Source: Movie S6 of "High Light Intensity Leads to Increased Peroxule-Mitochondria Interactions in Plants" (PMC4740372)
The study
The authors expose living Arabidopsis thaliana seedlings to short periods of high light, a source of oxidative stress, and film peroxisomes and mitochondria. They examine peroxules, thin protrusions of peroxisomes known from earlier work.

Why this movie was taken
It follows both organelles in one cell of the anisotropy1 (any1) mutant, a cellulose synthase mutant with reduced cell wall crystallinity, after 4 min of high light (about 850 µmol m−2 s−1 in the methods). The related figure names a hypocotyl cell. Single-panel confocal view: mitochondria green (mitoGFP); peroxisomes yellow to orange (YFP-PTS1, detected in both the green and red channels); chloroplast blue (chlorophyll autofluorescence, false colour). The movie covers nearly 5 min; no clock is printed and the exact frame interval is not given. Scale bar 5 µm.

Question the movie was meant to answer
How do peroxisomes, mitochondria and the chloroplast move, change shape and lie relative to one another after high light?

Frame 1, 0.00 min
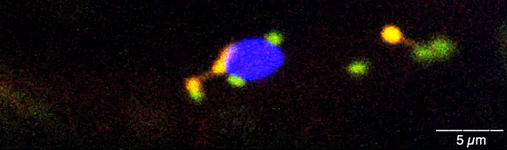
In a light-grown hypocotyl cell, chloroplasts, peroxisomes and mitochondria share photorespiration: glycolate leaves the chloroplast, is oxidised in the peroxisome with release of H2O2, which catalase removes, and the resulting glycine is processed in mitochondria. High light adds to the oxidative load, and in other work peroxisomes respond by extending peroxules, matrix-filled membrane tubules that often align with ER. Actin-myosin streaming normally keeps peroxisomes and mitochondria moving. The any1 background alters cellulose in the wall, so any effect on organelles inside is probably indirect. The movie asks whether peroxules hold or guide neighbouring organelles.

After 4 min of high light, two peroxisomal systems are already extended. One peroxisome is flattened against an end of the chloroplast, and a thin YFP-PTS1 strand joins it to a second swelling about 2–3 µm away, where a mitochondrion abuts. This could be one stretched peroxisome, a dividing one, or two linked by a peroxule; one frame cannot decide. Farther off, a round peroxisome of about 1.5 µm sends a short peroxule toward a mitochondrial cluster. Two more mitochondria touch the chloroplast's flanks, and another lies free. Such closeness is within light-microscope resolution, so it suggests contact without proving tethering.

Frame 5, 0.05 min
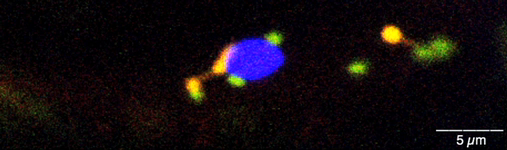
No organelle moves or changes shape over this interval, but this cannot be read as a pause in streaming, because a single scan is being shown again. The peroxisome stays flattened against the chloroplast, its YFP-PTS1 strand still reaches the swelling with the abutting mitochondrion, and the other peroxisome keeps its short peroxule pointed at the mitochondrial cluster, all with the same fine grain as before.

The stillness therefore says nothing about tethering or about whether actin-myosin transport is active: the mitochondrion lying free of any visible peroxule is just as motionless as those in contact. Telling a tether from a shared track will require organelles that move, ideally with a peroxule and its neighbouring mitochondrion shifting together while others do not.

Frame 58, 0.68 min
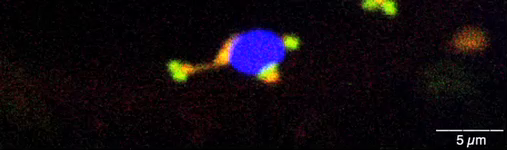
The peroxule beside the chloroplast now behaves like a flexible tether that lengthens and shortens repeatedly. The span from its base to the terminal swelling goes from about 2 µm to 3.6 µm in the first few seconds (0.06 min), slackens and bends by 0.18 min, reaches about 3.6 µm again by 0.36 min, then shortens to roughly 2 µm, while the peroxisome body stays pressed to the chloroplast. The abutting mitochondrion travels with the swelling, which is the co-movement that tethering predicts, though a shared actin or ER track could produce it too.

Another mitochondrion appears at the chloroplast's lower flank by 0.06 min, just as the free one vanishes. If they are the same, it covered nearly 6 µm at about 1.6 µm/s and docked without a peroxule. Only one is left there by 0.12 min, and a mitochondrion from this flank then moves along the peroxule at about 0.5 µm/s, slowing beside the swelling. By 0.68 min it touches the first partner, but fusion is not shown. The swelling has shrunk, perhaps because matrix flowed into the tubule or it tilted out of focus.

A new peroxisome–mitochondrion pair reaches the chloroplast, so transport is clearly active. The distant peroxisome blurs out of focus, so its peroxule cannot be judged.

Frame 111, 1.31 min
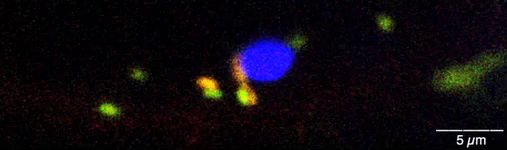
The peroxule swings around its chloroplast-bound base and exchanges, or at least briefly loses, its mitochondrial partners. Until 0.89 min it holds its outward course with both mitochondria at the swelling. By 1.00 min it bends and carries them along, supporting a flexible link or shared track. Its distal part then leaves focus, and by 1.21 min it reappears turned roughly a quarter circle, with no mitochondrion at its tip. Any tether is therefore probably reversible, although the separation itself was not seen.

By 1.31 min a mitochondrion again abuts the tip, but its identity is uncertain. Another peroxisome now lies against a mitochondrion a few micrometres away, close to where a lone one sat at 1.21 min. It probably arrived from another focal plane; a fragment pinched from the peroxule is less likely, since the peroxule kept its swollen tip.

The pair below the chloroplast left by 0.79 min, whereas the peroxisome body stays attached. So does a mitochondrion on the chloroplast's opposite upper flank, which keeps its place within about 0.6 µm with no peroxule near it, though it dims from 1.19 min as if sinking out of focus. Lasting closeness to the chloroplast is therefore not special to the peroxisome. ER or actin movement could drive the peroxule's swing; neither is labelled.

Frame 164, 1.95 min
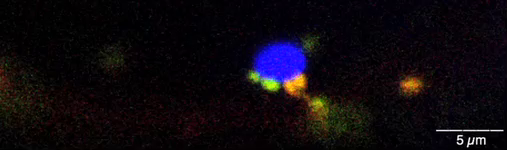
The peroxisome contact with the chloroplast is persistent but mobile. Its YFP-PTS1 body shifts about 3–4 µm from the chloroplast's flank to its lower far side, and the peroxule moves with it. A mitochondrion on the opposite upper flank keeps its place, which argues against simple in-plane rotation of the chloroplast. The body probably slides along the surface, but from 1.53 to 1.73 min two peroxisomal patches lie on the chloroplast, so stretching, or a handover between two peroxisomes, is also possible. By 1.84 min one lobed body remains.

The peroxule tip again loses its mitochondrion by 1.53 min. At 1.62 min elongated mitochondria crowd its base and line its course, and by 1.84 min one sits at the tip of a thin strand. The peroxule thus outlasts individual partnerships, favouring brief contacts or a shared ER–actin route over a permanent tether.

By 1.95 min two mitochondria touch the chloroplast beside the peroxisome. At least one probably came from the group approaching its flank, a grouping suited to photorespiratory exchange, which is not measured here.

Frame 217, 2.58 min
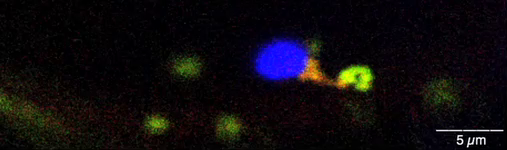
The peroxule now lies along a route that mitochondria travel, which strengthens the shared-track idea over a permanent tether. By 2.05 min it has swung further round to point away from the chloroplast on the side opposite its first course, with a small mitochondrion at its tip, and by 2.16 min that tip is bare. Mitochondria lined up below the chloroplast then crowd the peroxisome body at 2.27 min, and by 2.47 min a string of them runs along the peroxule and several micrometres beyond its tip. By 2.58 min the base is clear. This suggests net movement outward, with pauses beside the peroxisome, though individuals cannot be followed. An ER–actin strand extending past the peroxule would explain it; neither is labelled.

The peroxule keeps its 2–3 µm reach, and its body stays on the chloroplast, drawn into a wedge that may reflect tension. A ring-like mitochondrion now abuts the tip. It could be one elongated mitochondrion curled round, or several clustered. Rings and coils are among the transient shapes that elongated Arabidopsis mitochondria take as the ER around them moves (PMC4585081), so this form alone does not point to oxidative damage.

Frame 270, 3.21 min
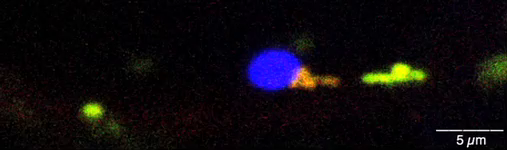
The peroxule loses a whole group of mitochondria yet stays extended, which argues against those mitochondria having to hold it out. A large mitochondrion appears under the chloroplast at 2.68 min, and by 2.74 min, one scan later, one like it lies at the peroxule tip nearly 6 µm away (about 1.6 µm/s if it is the same one). It crowds there with the earlier partners until 2.89 min, then the group draws into a chain pointing outward. By 3.04 min about 2 µm separates it from the tip, and the gap persists to 3.20 min while the near end of the chain thins into a tail.

As the chain leaves, the peroxule straightens into line with it, as expected if both follow the same ER or actin strand. The peroxisome and chloroplast meanwhile shift together by about 1 µm the opposite way. Release of tension could explain that, as could streaming, but the shared shift suggests firm attachment.

The earlier ring has opened into a larger and a smaller piece, favouring a curled mitochondrion or a cluster over a stable ring.

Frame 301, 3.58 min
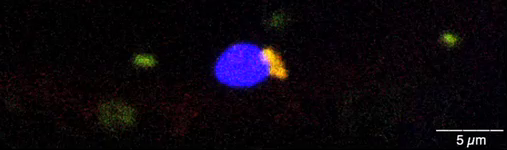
The peroxule has disappeared as an outward extension, probably by retracting into the peroxisome, while the chloroplast contact survives. The departing mitochondrial chain runs ahead at roughly 1 µm/s until 3.33 min, and only one mitochondrion is left at that distance by 3.46 min. The bare peroxule nevertheless persists, slightly shortened, to 3.52 min, so no abutting mitochondrion was needed to keep it out for nearly 30 s.

The chloroplast and its peroxisome then move away from the departed chain, covering about 1.8 µm between 3.46 and 3.58 min. The peroxule tip follows instead of stretching back, suggesting that whatever held it, perhaps ER or actin, has let go. By 3.58 min the YFP-PTS1 body lies elongated along the chloroplast edge and holds about as much signal as body and peroxule did together. Returning matrix, or a peroxule folded against the body, would explain this better than a piece lost from view. The contact also shifts up the chloroplast's end, by sliding or by the chloroplast rolling.

The mitochondrion that had sat on the upper flank since the start is left behind as a blurred spot between 3.39 and 3.58 min, so the moving chloroplast keeps its peroxisome but not this neighbour.

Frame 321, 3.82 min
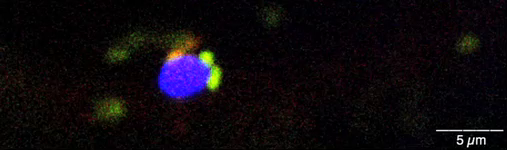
Mitochondria now come to the chloroplast with no peroxule reaching toward them, so peroxule capture is not required for this encounter. A cluster enters at 3.66 min from the side where the earlier chain left and reaches the bare end by 3.70 min, at about 1 µm/s if it is the same cluster. Traffic along this side therefore probably runs both ways, qualifying the earlier outward trend.

The YFP-PTS1 body stays compact at 3.66 min, supporting peroxule retraction, then shifts along the chloroplast to its opposite shoulder, meeting another mitochondrion on the way. It may slide, or the chloroplast may roll.

Between 3.78 and 3.82 min the chloroplast jumps nearly 3 µm, while the blurred mitochondrion below stays put, so this is not a whole-field shift. Two mitochondria remain pressed to its trailing flank and the peroxisome to its shoulder, consistent with adhesion or shared actin-driven streaming. A second peroxisomal spot among the mitochondria at 3.78 min is gone by 3.82 min; faint YFP-PTS1 above the shoulder could be a new peroxule or another peroxisome.

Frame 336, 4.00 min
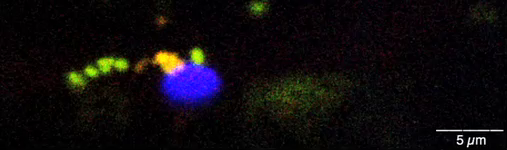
The chloroplast-bound peroxisome has a peroxule again, reaching toward mitochondria. By 3.94 min a thin YFP-PTS1 strand runs about 2.5 µm from the body to a mitochondrial pair, with another mitochondrion beyond. The body and mitochondria sharpen together, so the strand may have risen into focus rather than newly grown. That also makes the retraction inferred at 3.58 min less certain. The faint signal above the shoulder probably belonged to this peroxisome, which is now two-lobed.

By 4.00 min four mitochondria form a chain that continues the peroxule's line, as a shared ER–actin route would predict. Only a short hooked YFP-PTS1 piece remains visible between chain and body, with small gaps on both sides. The peroxule may have thinned, left focus or broken; separation is not shown.

On the chloroplast, the two flank mitochondria move apart by 3.88 min and the lower one then fades from focus. One mitochondrion remains near the peroxisome, though its identity is uncertain. The peroxisome's contact again outlasts these arrangements.

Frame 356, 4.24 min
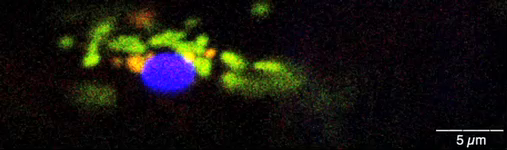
The chloroplast turns into a crowded meeting point while its attached peroxisome is drawn out and shortens again. At 4.08 min a faint YFP-PTS1 strand runs from the body toward a mitochondrion and a second peroxisomal swelling. By 4.12 min these lie in a beaded line reaching about 5 µm from the chloroplast, and the body tapers along it, as if pulled. This weakens the idea that the strand had broken, although the swelling may be a separate peroxisome on the same route. By 4.20 min two mitochondria flank the swelling, with a gap before the strand, and by 4.24 min the body is compact.

Mitochondria, meanwhile, stream in and cover the chloroplast's upper surface by 4.24 min, some probably rising into focus. A peroxisome arriving with a mitochondrion at 4.20 min may be the one then pressed on the opposite shoulder. The chloroplast shifts nearly 2 µm toward the peroxule side, with its first peroxisome still attached. Converging actin–ER traffic, rather than capture by one peroxule, probably gathers this crowd.

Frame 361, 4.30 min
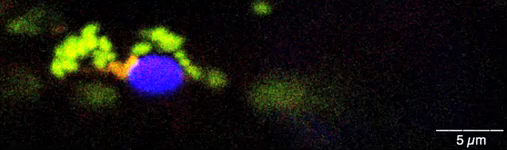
The chloroplast-bound peroxisome is drawn out again, and mitochondria gather around its extending side. Its body, compact at 4.24 min, now forms a bent wedge on the chloroplast shoulder. From it a faint YFP-PTS1 strand runs about 2–3 µm beneath an arch of mitochondria, one end of which abuts the wedge. A peroxule lying within the cluster would explain this, though the small swelling previously beside the body may simply have merged with it in projection.

The crowd over the chloroplast has split into this arch and a smaller group on the upper and opposite flanks. Members probably moved outward along the peroxule's route, but others may have risen into focus, so the brighter mitoGFP need not mean fusion. The chloroplast shifts about 1 µm toward the arch while a distant mitochondrion stays put. Pulling through the peroxisome or shared streaming could both do this. The peroxisome on the opposite shoulder is no longer visible, so that contact was brief or left focus.

All this appears in one step after repeated identical images, so intermediate paths and speeds are unknown.

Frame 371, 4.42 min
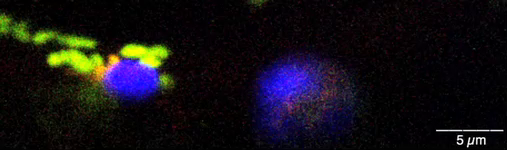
The peroxule persists as the mitochondria above it rearrange, then loses its clear outline as the chloroplast moves along the same route. By 4.36 min the mitochondrial arch has flattened and lifted off, exposing a straight YFP-PTS1 strand about 3 µm long that tapers from the wedge. This supports the earlier reading of a peroxule hidden by the cluster and shows it can stay extended without a mitochondrion visibly at its tip.

By 4.42 min mitochondria form a long file running outward past the peroxule's former reach, while a shorter group abuts the peroxisome. The chloroplast has moved about 1.5 µm that way, far more than a distant mitochondrion. Shared actin-driven streaming probably explains both, though pulling through the peroxisome could contribute. The YFP-PTS1 body now appears as two lobes on the chloroplast; division, a second peroxisome or tilt are all possible.

Most mitochondria on the opposite flank, with a faint peroxisome beyond them, disappear from view. A second chloroplast comes into partial focus, so some of these changes probably involve depth.

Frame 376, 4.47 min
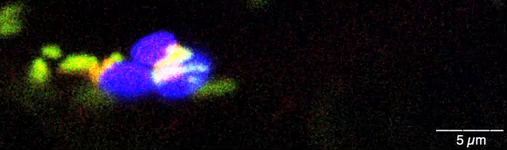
Streaming probably now carries whole chloroplasts as well as the smaller organelles. In one step after identical repeated images, two more chloroplasts abut the first, while the blurred one about 9 µm away vanishes. That body was about 7 µm wide, so it may have been this pair out of focus. Covering the distance in a few seconds would need roughly 2–3 µm/s. That is above the mean of about 1 µm/s measured for mitochondria and peroxisomes in tobacco-relative leaf cells, but near the 3 µm/s of the fastest myosin-driven compartment there (PMC4591342), and much faster than typical chloroplast light avoidance. Rising from another depth could also contribute.

Organelles cross the face of the newcomers and the cleft between them. Their strongly overlapping mitoGFP and chlorophyll signals, with a YFP-PTS1-like rim, suggest mitochondria plus at least one peroxisome, but overlap prevents a secure count.

The first chloroplast shifts only about 0.4 µm, and its YFP-PTS1 wedge stays on the same shoulder with mitochondria abutting it. That contact therefore survives the crowding. No separate peroxule can be resolved, and the long mitochondrial file has dispersed or left focus.

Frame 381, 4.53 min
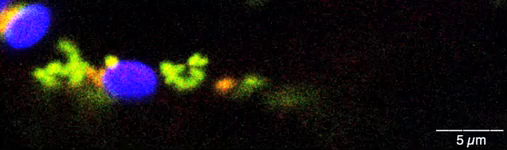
The extra chloroplasts were probably streaming past. They leave the first chloroplast in one step, and two chloroplasts with a peroxisome wedged between them now lie beyond the peroxule side, one cut off by the field edge. If they are the same pair, they covered 10–12 µm at about 3 µm/s, in line with their arrival and with fast actin-myosin streaming. The peroxisomal signal between them fits the one seen in the cleft, suggesting the three travelled together. A change in depth remains possible.

The first chloroplast moves only about 0.3 µm and keeps its peroxisome, so it is probably held more firmly or lies outside the fast stream. Mitochondria regroup into a branched cluster against that peroxisome, whose short YFP-PTS1 bridge spans about 1 µm.

At the opposite end, a horseshoe of mitochondria appears without a visible peroxule. Farther out, a separate peroxisome abuts a mitochondrion. Shared streaming could cluster both groups; fusion is not shown.

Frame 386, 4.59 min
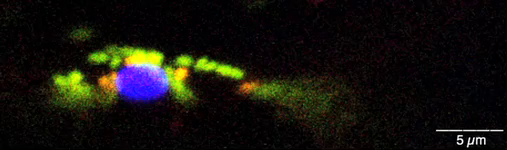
The chloroplast again becomes a meeting point, this time with traffic running along its upper surface toward the side opposite the original peroxule. In one step after repeated identical images, mitochondria form an arch over it. The horseshoe is gone, and a beaded file extends outward to within about 1 µm of the separate peroxisome. The horseshoe probably unrolled into that file, which would suit a cluster or curled mitochondrion drawn along an unlabelled ER–actin strand, but identities cannot be traced.

The chloroplast, the original peroxisome and the outer peroxisome shift about 1–2 µm in this direction while a faint distant signal stays put, so streaming probably carries them. The two passing chloroplasts have left the field or focal plane.

The original YFP-PTS1 contact survives, dimmer and without a resolvable peroxule. A second peroxisome now lies beside mitochondria at the opposite shoulder, and mixed signal beneath the arch suggests a third. Their arrival shows that this chloroplast can contact several peroxisomes at once, though projection may exaggerate the closeness.

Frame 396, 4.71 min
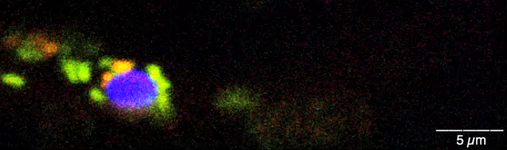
The chloroplast keeps its original peroxisome while most of its other neighbours change, so the long-lived attachment now stands out clearly against the passing traffic. By 4.65 min that YFP-PTS1 body is drawn out by about 2 µm along the chloroplast's shoulder, and by 4.71 min it lies as two lobes bent over the upper surface. It could be one stretched peroxisome or two side by side.

On the opposite side, the mitochondrial file collapses toward the chloroplast. A large peroxisome with a smaller lobe appears about 3 µm away, linked to the chloroplast by a small mitochondrion. This may be the outer peroxisome drawn inward, or one from beneath the arch moving out. Both peroxisomes there are gone by 4.71 min, so those contacts were brief or left focus.

Mitochondria now line this flank as a continuous band about 3.5 µm long, with no visible peroxule, so mitochondrial contact with the chloroplast does not appear to need one. The chloroplast shifts under 1 µm, suggesting that streaming sorts loosely held organelles past a better-anchored one.

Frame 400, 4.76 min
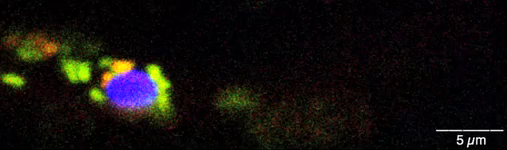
No organelle visibly moves or changes shape over this interval. Because even the fine grain within the mitochondria repeats, this is probably one scan shown again rather than about 3 s of arrested streaming. It therefore adds no time to the lifetime of any contact.

The arrangement itself still says something about partnership. The two YFP-PTS1 lobes lie against the chloroplast, with a small mitochondrion beside the upper lobe and another near the lower one, so all three photorespiratory organelles sit within about a micrometre of each other without a resolvable peroxule. That closeness would suit metabolite exchange, but exchange is not measured here.

About 2 µm away, two mitochondria lie side by side with a dim seam between them. They could be neighbours, a recently divided pair or one folded mitochondrion; a single view cannot tell. No YFP-PTS1 strand visibly reaches them, so a peroxule is probably not what holds them there.

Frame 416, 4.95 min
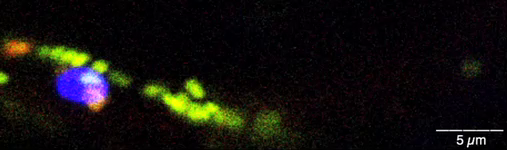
The chloroplast probably changes peroxisomal partners, and the new one extends a peroxule. By 4.80 min the earlier YFP-PTS1 body has dimmed on its shoulder, while another peroxisome sits at the opposite lower shoulder. By 4.89 min the first is barely detectable, so the "long-lived" contact either ended or left focus. The new body tapers at 4.86 min into what by 4.89 min is a faint strand about 3 µm long, with a mitochondrion at its base and a mitochondrial chain running roughly parallel. By 4.95 min no strand is visible, and retraction cannot be told from tilt.

Streaming remains fast: a free peroxisome covers at least 9 µm outward at about 2.5 µm/s or more, if it is the same one, before the field edge cuts it off. The chloroplast instead drifts nearly 4 µm the opposite way, with the new peroxisome attached for the last 2.5 µm or so. The mitochondria curled on its surface at 4.86 min disperse by 4.89 min as the chain forms, then regroup several micrometres away without a visible peroxule. Over the movie, peroxules appear to be transient extensions along shared, probably ER–actin, routes more than lasting mitochondrial tethers.

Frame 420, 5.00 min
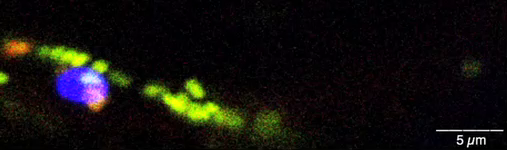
No organelle visibly moves or changes shape over this interval, and the repeated grain within even the faint distant organelle suggests one scan held rather than streaming that has stopped. It therefore gives no evidence that the new peroxisome–chloroplast contact lasts longer or that its peroxule stays retracted.

The closing arrangement fits transport along a shared route. Mitochondria form an interrupted file about 15 µm long, passing over the chloroplast's upper flank, with a separate peroxisome about half a micrometre from one end. An unlabelled actin–ER strand would probably explain this line, since no YFP-PTS1 strand links its members. The chloroplast-bound peroxisome sits on the lower shoulder, and its signal overlaps chlorophyll, so it lies partly over or under the chloroplast. A second overlap patch beside it is probably a mitochondrion, which would put all three photorespiratory organelles together without a resolvable peroxule, although projection may exaggerate the contact.

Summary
In a light-grown hypocotyl cell, chloroplasts, peroxisomes and mitochondria share photorespiration, and in other plant cells actin-myosin streaming and the ER shape their movements. Here, after high light, one peroxisome lies against a chloroplast and extends a peroxule whose swollen tip abuts a mitochondrion (0.00 min). The peroxule stretches to about 3.6 µm twice (0.06, 0.36 min), shortens and swings round to the opposite side, and its tip loses and regains mitochondria (1.21–2.16 min). A mitochondrial group gathers at the tip (2.89 min), then departs. The peroxule stays out without it until 3.52 min and is gone from view by 3.58 min, probably retracted.

Peroxisomal strands reappear at 3.94, 4.12 and 4.36 min. Traffic becomes crowded: mitochondria cover the chloroplast (4.24 min), other chloroplasts pass (4.47–4.53 min), and mitochondria repeatedly form files and clusters. The first peroxisome probably remains attached until about 4.80 min, although its identity is less certain after depth changes. Another is attached at the end. ER–actin routes probably organise this traffic, but neither is labelled.

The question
The movie answers partly. It clearly shows movement and rearrangement: peroxules extend, bend and shorten (0.00–0.68, 2.58, 3.58 min), mitochondria join and leave them (1.21, 2.16, 3.04 min), and a peroxisome stays beside the chloroplast as both shift (3.21, 3.82 min). Mitochondria also reach the chloroplast without a visible peroxule (3.70, 4.71 min), and one sits on its upper flank, away from the peroxule, from the start until about 3.3 min. Peroxule–mitochondrion associations are therefore brief, while associations with the chloroplast itself can last minutes.

It cannot show physical tethering, metabolite exchange or fusion. A single optical plane and steps of several micrometres between scans limit tracking. With one cell and no comparison inside the movie, neither high light nor *any1* can be identified as the cause. In the study's low-light movie, peroxisomes look round, without clear peroxules, yet mitochondria still gather beside chloroplasts. In its movie S3, a chloroplast-attached peroxisome holds out a peroxule well over 10 µm long with mitochondria at its tip. The first fits a role for light in extending peroxules, but these are single cells.

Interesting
A chloroplast–peroxisome contact outlasts most mitochondrial contacts and survives a nearly 3 µm chloroplast jump (3.82 min), whereas the long-standing flank mitochondrion is left behind as the chloroplast moves (3.39–3.58 min). This could mean specific adhesion. Optical tweezers have already shown that chloroplast-associated peroxisomes are harder to pull away than free ones (PMC4809892). I am moderately confident that the contact persists here, less so about adhesion. The same pulling test after low and high light, with volumetric imaging to confirm identity, would settle it.

A peroxule stays extended for nearly 30 s after its mitochondria leave, having straightened toward their path (3.04–3.52 min). ER or actin may hold it out; peroxules elsewhere extend and retract along ER tubules (PMC3721060). I am fairly confident in the persistence, but the mechanism here is a guess. Dual ER and actin markers, with latrunculin B to depolymerise actin, would test it.

Mitochondria adopt a ring-like form (2.58 min) and a horseshoe (4.53 min), then open or disperse. These may be flexible single mitochondria or transient clusters. Elongated Arabidopsis mitochondria form rings and coils in alignment with the ER (PMC4585081), so stress need not be involved. The shapes are clear, but their composition and cause are not. Photoconvertible matrix protein in single mitochondria would reveal continuity, and redox sensors with low-light and wild-type controls would test stress.

